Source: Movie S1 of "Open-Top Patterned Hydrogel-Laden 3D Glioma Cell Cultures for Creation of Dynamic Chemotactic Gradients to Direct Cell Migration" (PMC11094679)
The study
The authors build an open-top fluidic device in which a cell-laden hydrogel about 1 mm deep lies directly beside flow channels, and use it to expose human U87 glioma cells in 3D culture to chemical gradients. They also compare hydrogel compositions for the culture.

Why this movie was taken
It belongs to the hydrogel comparison. Two greyscale panels, apparently transmitted light, show U87 cells encapsulated in photo-cross-linked gels: left, labelled "Hybrid", norbornene-modified hyaluronic acid mixed with gelatin methacrylate (methods: 1% and 2%); right, labelled "NorHA", the norbornene-modified hyaluronic acid gel without gelatin. No fluorescent marker is visible. No clock or scale bar is printed. The general methods give 10x z-stack imaging every 15 min for 24 h at 37 °C, but whether this applies here is not stated, nor is any chemoattractant mentioned for this movie. The "flixier" mark is from video-editing software.

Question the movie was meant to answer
How do the shape and position of U87 cells behave over time in each of the two gels?

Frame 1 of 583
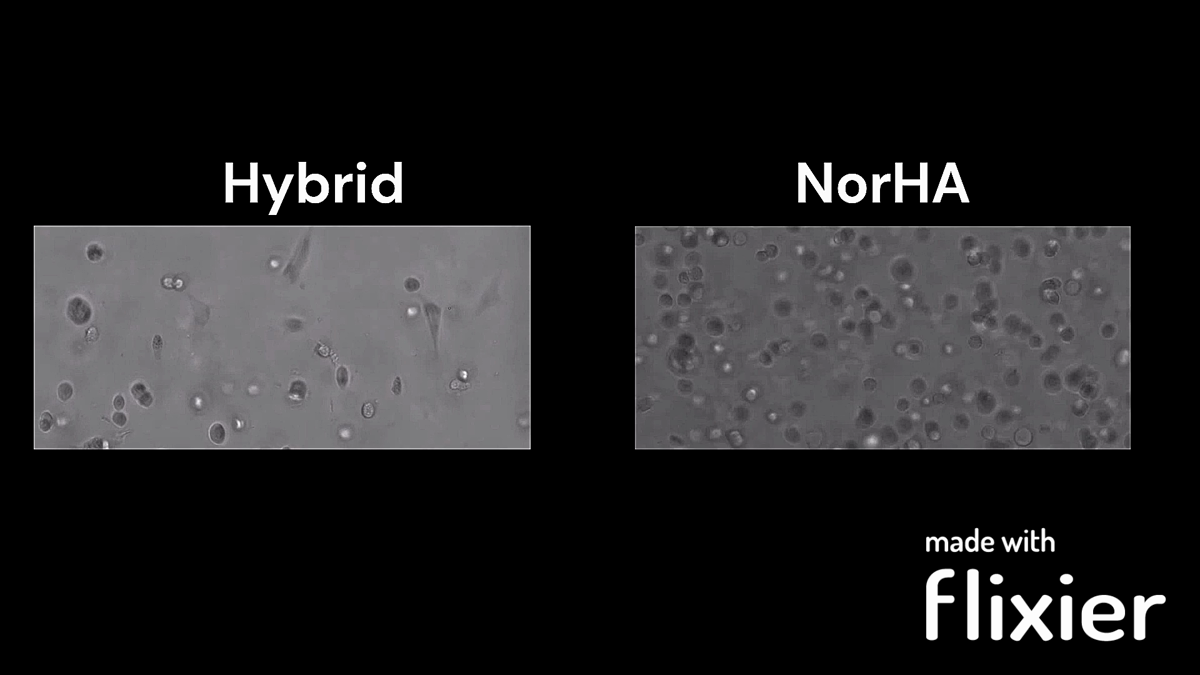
U87 glioma cells sit in two photo-cross-linked gels that probably give them different footholds. In other work, hyaluronic acid engages CD44 but offers integrins little to grip unless adhesive peptides are added, whereas gelatin carries RGD sites for integrins and sequences that matrix metalloproteinases can cut. A cell in a cross-linked network, whose pores are usually far smaller than itself, must pull on the matrix with actomyosin and cut or push it aside to elongate and crawl. Comparing the gels tests whether adding gelatin allows this.

The cells already differ. In the hybrid gel, several are drawn out into spindles or tapering triangles, so some have formed adhesions and polarised, while many neighbours remain round or oval. In NorHA nearly all cells are round, singly or in small clumps, with no clear long protrusions, as expected for cells that are confined or lack traction. Blurred cells lie above or below the focal plane, showing that both cultures occupy depth.

Roundness alone does not reveal whether a cell is healthy, dividing or dying. The NorHA field is also more crowded, and the flattest hybrid cells could be lying on a gel surface rather than inside it. One frame cannot show migration; cell displacement and reshaping will have to.

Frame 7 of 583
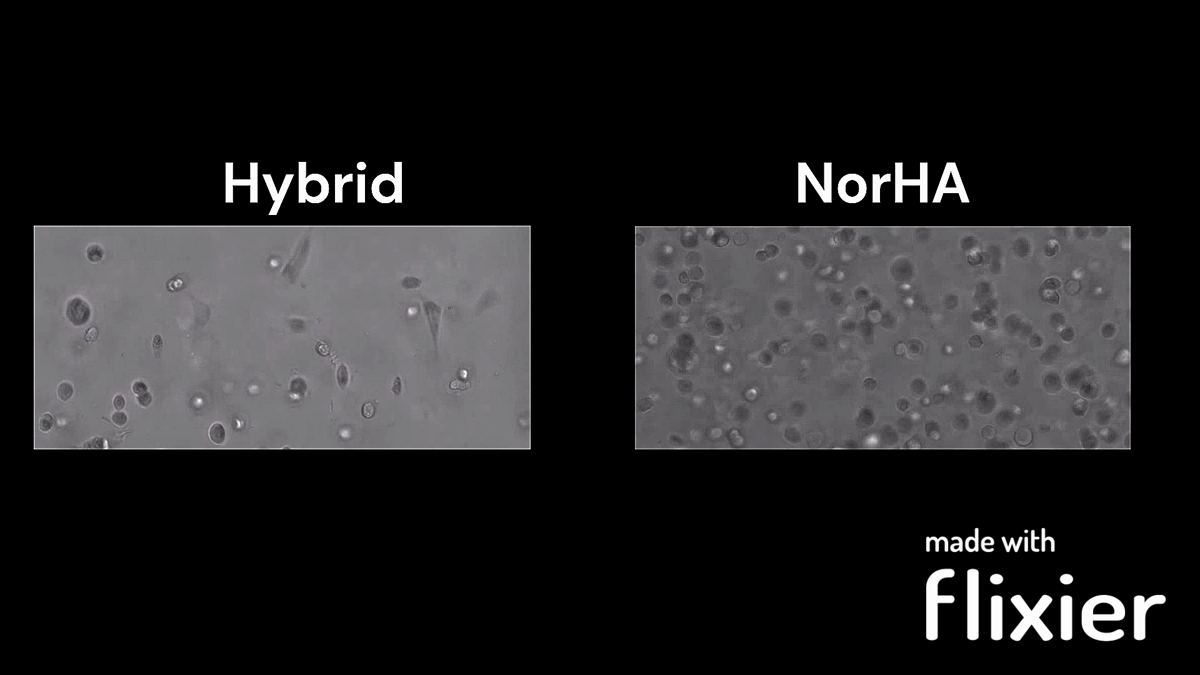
Some hybrid-gel cells are already changing shape over this short interval, while NorHA cells hold their places. Both panels show a new image only every sixth video frame, and the 97 images in the file match the general schedule of one every 15 min for 24 h, so this step is probably one acquisition, about 15 min.

In the hybrid gel, a round cell near the large tapering cell flattens into an oval, and the small pair in the upper left draws closer together and shifts slightly. This probably reflects actomyosin remodelling the cortex, perhaps helped by adhesion to gelatin, but rotation or early rounding changes could look similar. The established spindles barely move, so polarised shape does not yet mean crawling.

In NorHA, cell centres stay essentially fixed. One touching pair and one neighbouring doublet show sharper or fuller outlines, but the whole panel brightens and gains contrast in this step, so illumination or focus explains that more simply than swelling or blebbing. Living cells can remain active at the cortex while the network cages them, but one step cannot establish that here.

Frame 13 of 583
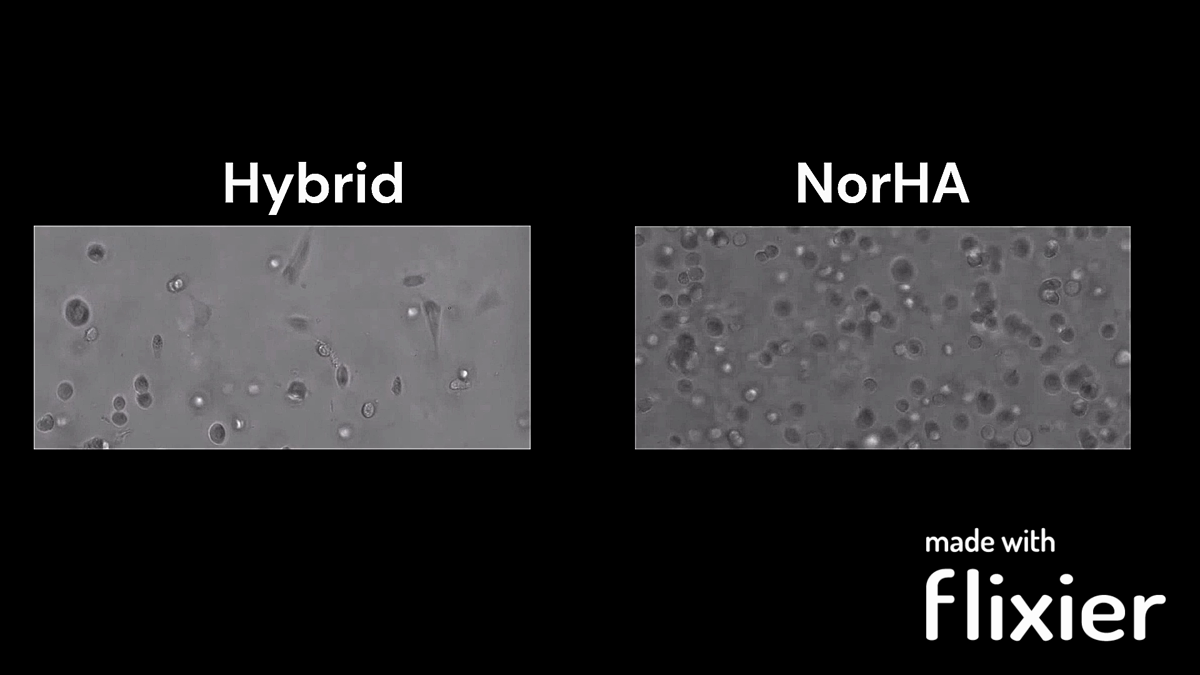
U87 cells in the hybrid gel keep remodelling their shape, while NorHA cells stay in place and change only at their edges. In the hybrid gel, the small oval cell near the centre and the one above the tapered spindle both lengthen, and a rounded cell below centre becomes more irregular. This fits actin-driven protrusion against a matrix that cells can grip, probably through integrins on gelatin, although tilting through the focal plane could contribute. The dark doublet at lower left now resolves into two bodies; without the preceding rounding and cleavage, I would not call it a division. The large spindles still barely advance.

In NorHA, the upper cell of the touching pair now curves further around its partner, and an angular cell near the centre becomes rounder, yet neither centre moves appreciably. Some cells therefore probably retain a deformable, active cortex, but without sustained traction or room to translocate. Slight refocusing could mimic part of this.

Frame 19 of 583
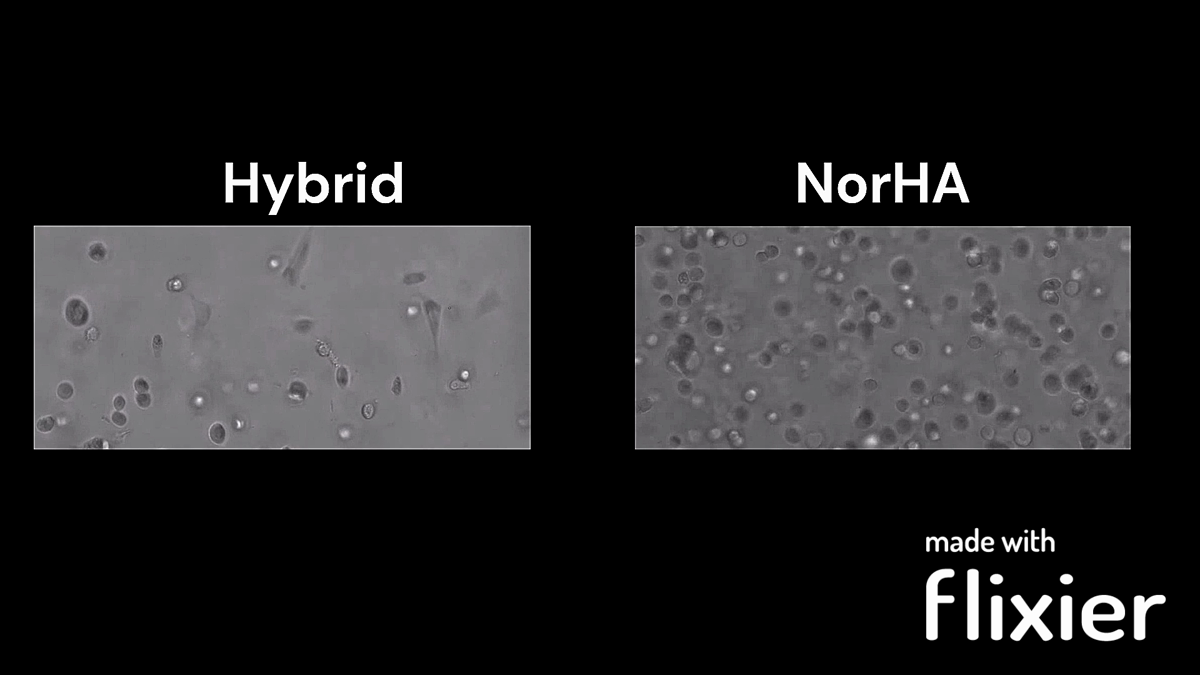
One hybrid-gel cell now changes position as well as shape. The small oval cell near the centre, which had lengthened, shifts a short way toward the linked pair below it and looks more compact. Extending and then drawing the body forward is how a cell crawls, with actin pushing the front and myosin contracting the rear. However, the move is only a fraction of the cell's length, and tilting or drifting through focus could look similar. The pale, out-of-focus cell at the far right appears more drawn out, and the oval above the tapered spindle edges upward. The large spindles stay put, so the longest cells are not yet the most mobile, perhaps because firm adhesions hold them.

In NorHA, singles, doublets and clumps keep their positions almost exactly. Inside the large clump at the left, however, a clear rounded space widens on one flank and a pale slit shows on the other, with dark material between. Fluid-filled vacuoles swelling inside a cell, or a lumen between cells, would look like this, and refocusing could add to it. The other cells' continued immobility fits caging or poor traction, but inactive or dying cells would also stay round and still.

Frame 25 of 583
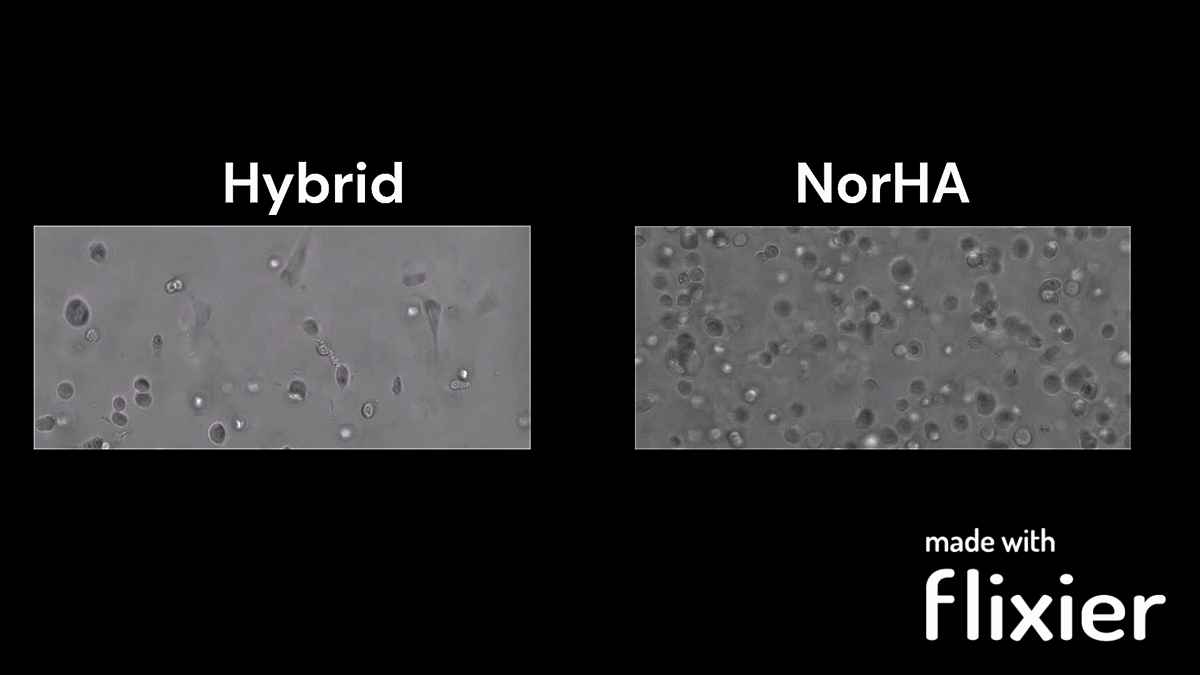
The small oval hybrid-gel cell carries on with the movement that began in the last interval, which makes real locomotion more likely than a focus drift. It now sits beside the upper member of the linked pair, having covered just over one cell diameter since the movie began, and its long axis has swung from lying across the gel to pointing roughly toward that neighbour. Turning while advancing fits actin protrusion being redirected and myosin pulling the body after it. Contact with the neighbour or a softer path through the gel could be steering it, but overlap at different depths would look the same. The upper-left pair now shows two more distinct rounded bodies, through rearrangement or refocusing, while the large spindles remain anchored.

In NorHA, the cells keep their centres and nearly all their outlines, including the curved pair. The exception is inside the left clump, where the clear space keeps widening, probably a swelling vacuole or lumen. So NorHA cells can change internally, yet only the hybrid shows a cell clearly changing place.

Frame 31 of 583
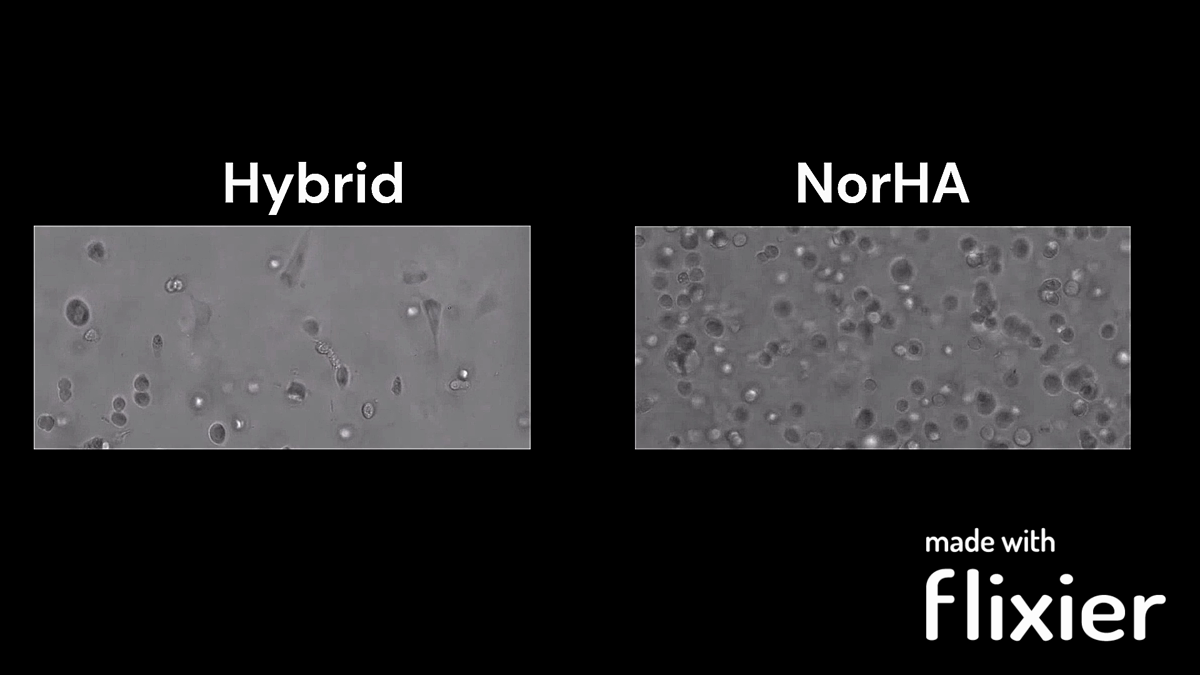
A round hybrid-gel cell near the left edge pinches into two nearly equal lobes within this one step, and it is probably dividing. It had become steadily rounder over the preceding steps and now lengthens by about half with a narrow waist at its middle, as a contracting actomyosin ring would produce. No chromosomes are visible, so only lasting separation of the lobes would settle it.

Elsewhere the central mover covers little new ground. It stays beside the linked pair, so it has probably paused. The oval above the tapered spindle becomes broader and less regular. The strand joining the linked pair looks thicker and more granular, consistent with cytoplasm or blebs pushed along it, though cell breakdown is also possible. The anchored spindles hardly move.

NorHA cells, including the curved pair, keep their centres and nearly all their outlines. The left clump now holds two clear spaces separated by a dark band, so its interior is still being rearranged, by vacuolation or fluid filling a lumen. Caging, quiescence and poor viability all remain possible for the still cells.

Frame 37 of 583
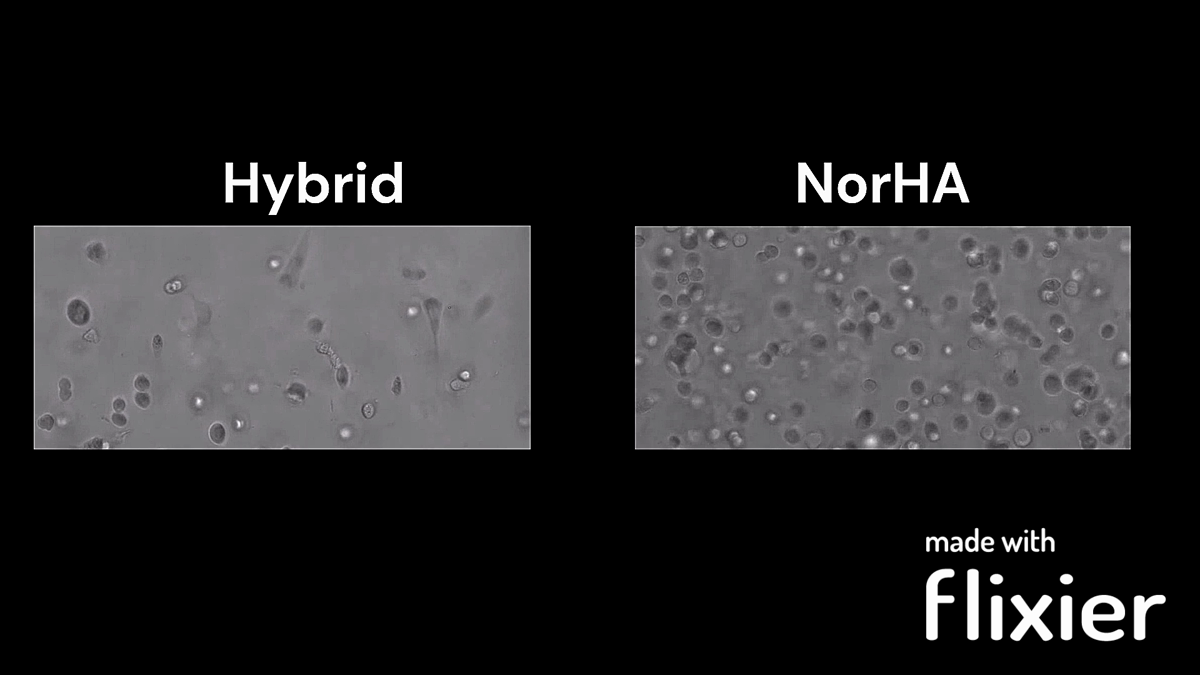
Hybrid-gel cells seem to alternate between extending and contracting, and several now draw in. The small oval beside the linked pair becomes rounder and better defined while moving only slightly, so its earlier advance has given way to a pause. The pale far-right cell looks shorter, and the blocky cell below centre becomes more oval. Myosin contraction could retract protrusions once adhesions release, although tilt through focus could also shorten a cell's outline. In the linked pair, the round upper body looks slimmer while the strand below it stays broad and granular, as if cytoplasm were moving from the body into the strand. The newly pinched cell at the left keeps its two equal lobes, as expected if it is dividing. A small rounded cell beside the large oval turns angular, suggesting local protrusion, while the large spindles stay anchored.

NorHA cells, including the central cluster and large clumps, keep their positions and round shapes, and the left clump keeps its two clear spaces. One small cell below centre gains a crisper rim without moving, which slight focal drift could explain. This persistence strengthens the case for immobility, but not for any one cause.

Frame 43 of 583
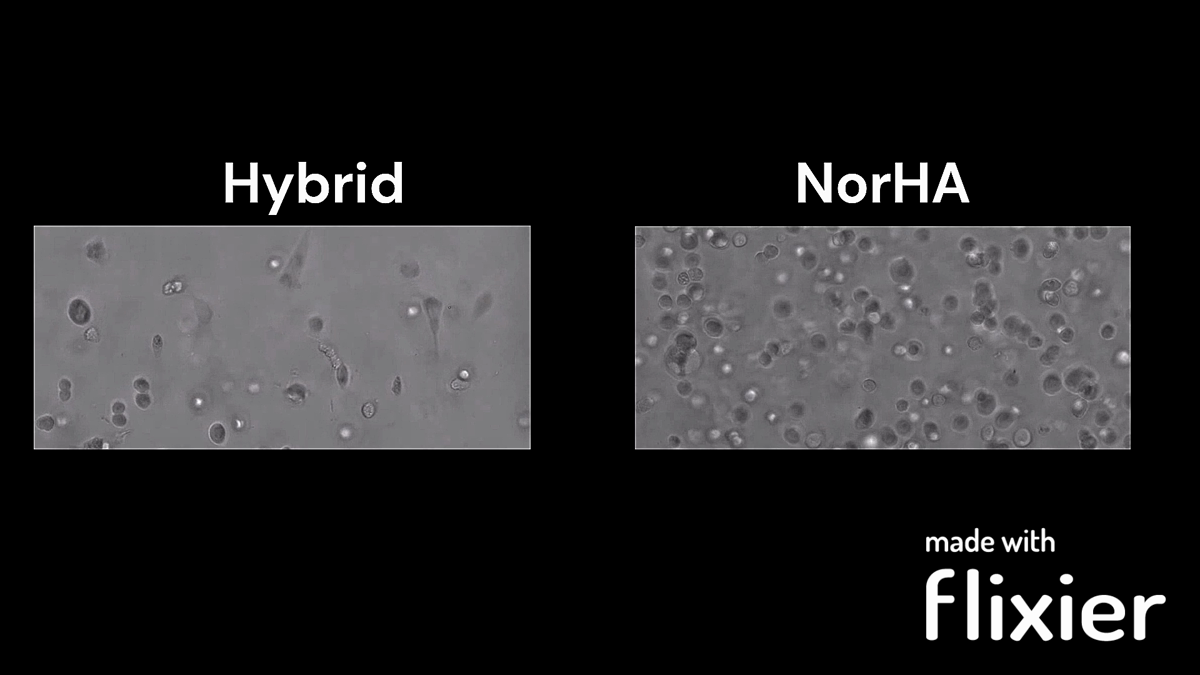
The granular upper member of the linked pair starts to move into its own strand. Its round body disappears as an outline and becomes one elongated, knobbly column running down to its partner, with a thin fibre left behind at the far end. A cell squeezing its contents along a leading process would look like this, with myosin pushing from behind, although blebbing could also contribute.

The oval above the tapered spindle pulls in to a rounder body and shifts about a third of a cell diameter away from that spindle, continuing a slow drift. The small angular cell beside the large oval at the left rounds up again, so its protrusion was short-lived. The two-lobed cell below it keeps a deep waist between equal halves, which fits division better than chance overlap. The large spindles remain anchored and the central mover stays paused.

NorHA cells keep their centres. Edges sharpen on many cells at once, including those in the clumps, which points to a slight focus or illumination shift rather than coordinated cortical activity, so the cells still look immobile.

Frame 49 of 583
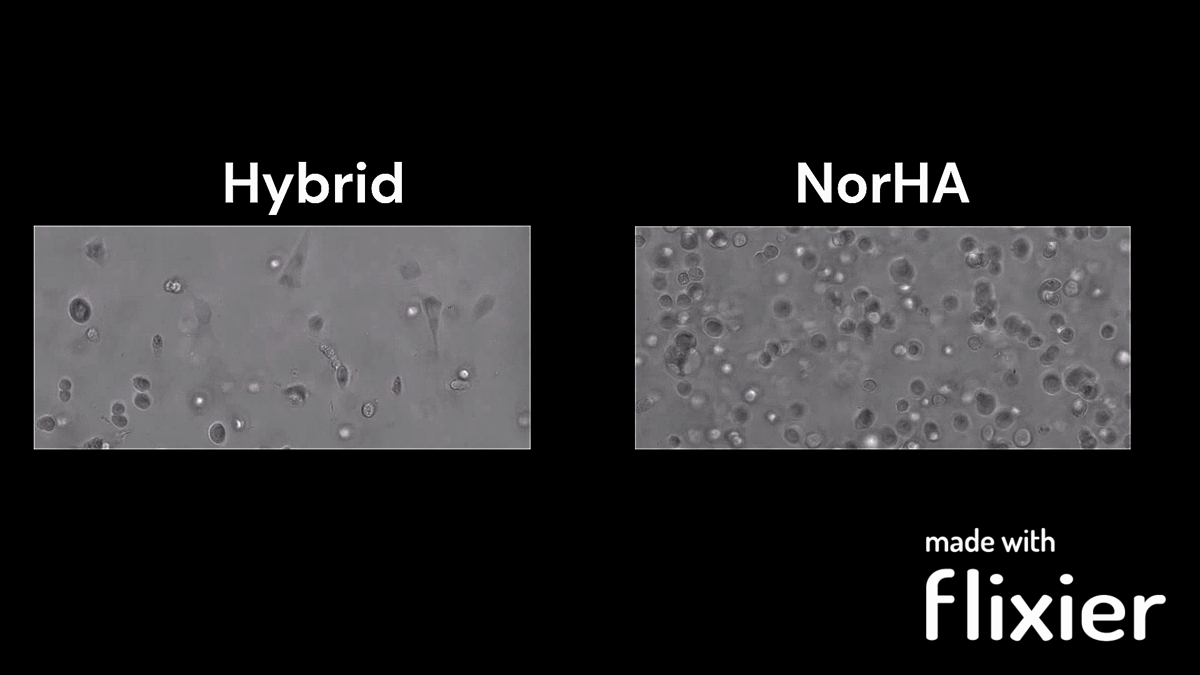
Hybrid-gel cells that had drawn in are extending again, so shortening looks like one phase of a reversible cycle rather than lasting rounding. The oval above the tapered spindle, compact in the last interval, broadens and becomes more angular, while the pale far-right cell lengthens toward its earlier drawn-out form. Renewed actin protrusion after a myosin-driven contraction would explain both, although each cell is soft-edged and could be tilting through focus. The upper-left pair looks more compact, perhaps because the two bodies press together or overlap more. The linked pair, the paused central mover and the large spindles hold their places, so this activity reshapes cells without carrying them far.

NorHA cells keep their centres and contacts, including the central cluster and the chain of cells beside it. Small contrast changes at their edges are too slight to count as cortical activity. The cells remain trapped or inactive, and the images cannot yet say which.

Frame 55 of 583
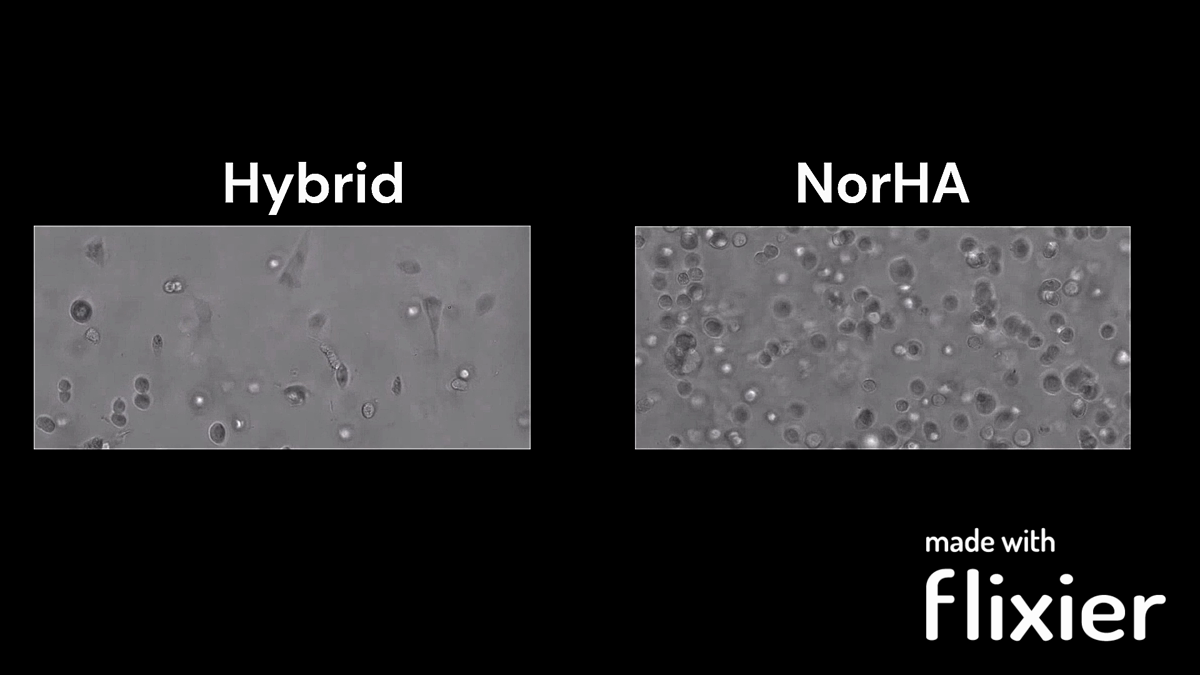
One NorHA cell finally does more than flicker at its edge: just beside the central cluster, a small, dark, irregular body becomes broader and mottled with dark granules without changing place. Blebbing or fragmentation of a dying cell could do this, as could a dividing or contracting cell seen end-on, or a cell rising into focus. Its neighbours stay the same, so a field-wide focus shift is unlikely. In the left clump the smaller of the two clear spaces fills with granular material. The rest of the NorHA cells hold their positions, so they still show no locomotion.

Hybrid-gel cells switch phase again. The oval above the tapered spindle, broad and angular before, narrows, while the pale far-right cell shortens, as expected if protrusion and myosin contraction run independently in each cell. The large oval at the left rounds up, and its small neighbour turns angular once more, which supports repeated, short-lived protrusion. The large spindles stay anchored, but the oval has by now crept more than one cell diameter from its starting place, so its repeated reshaping does carry it along.

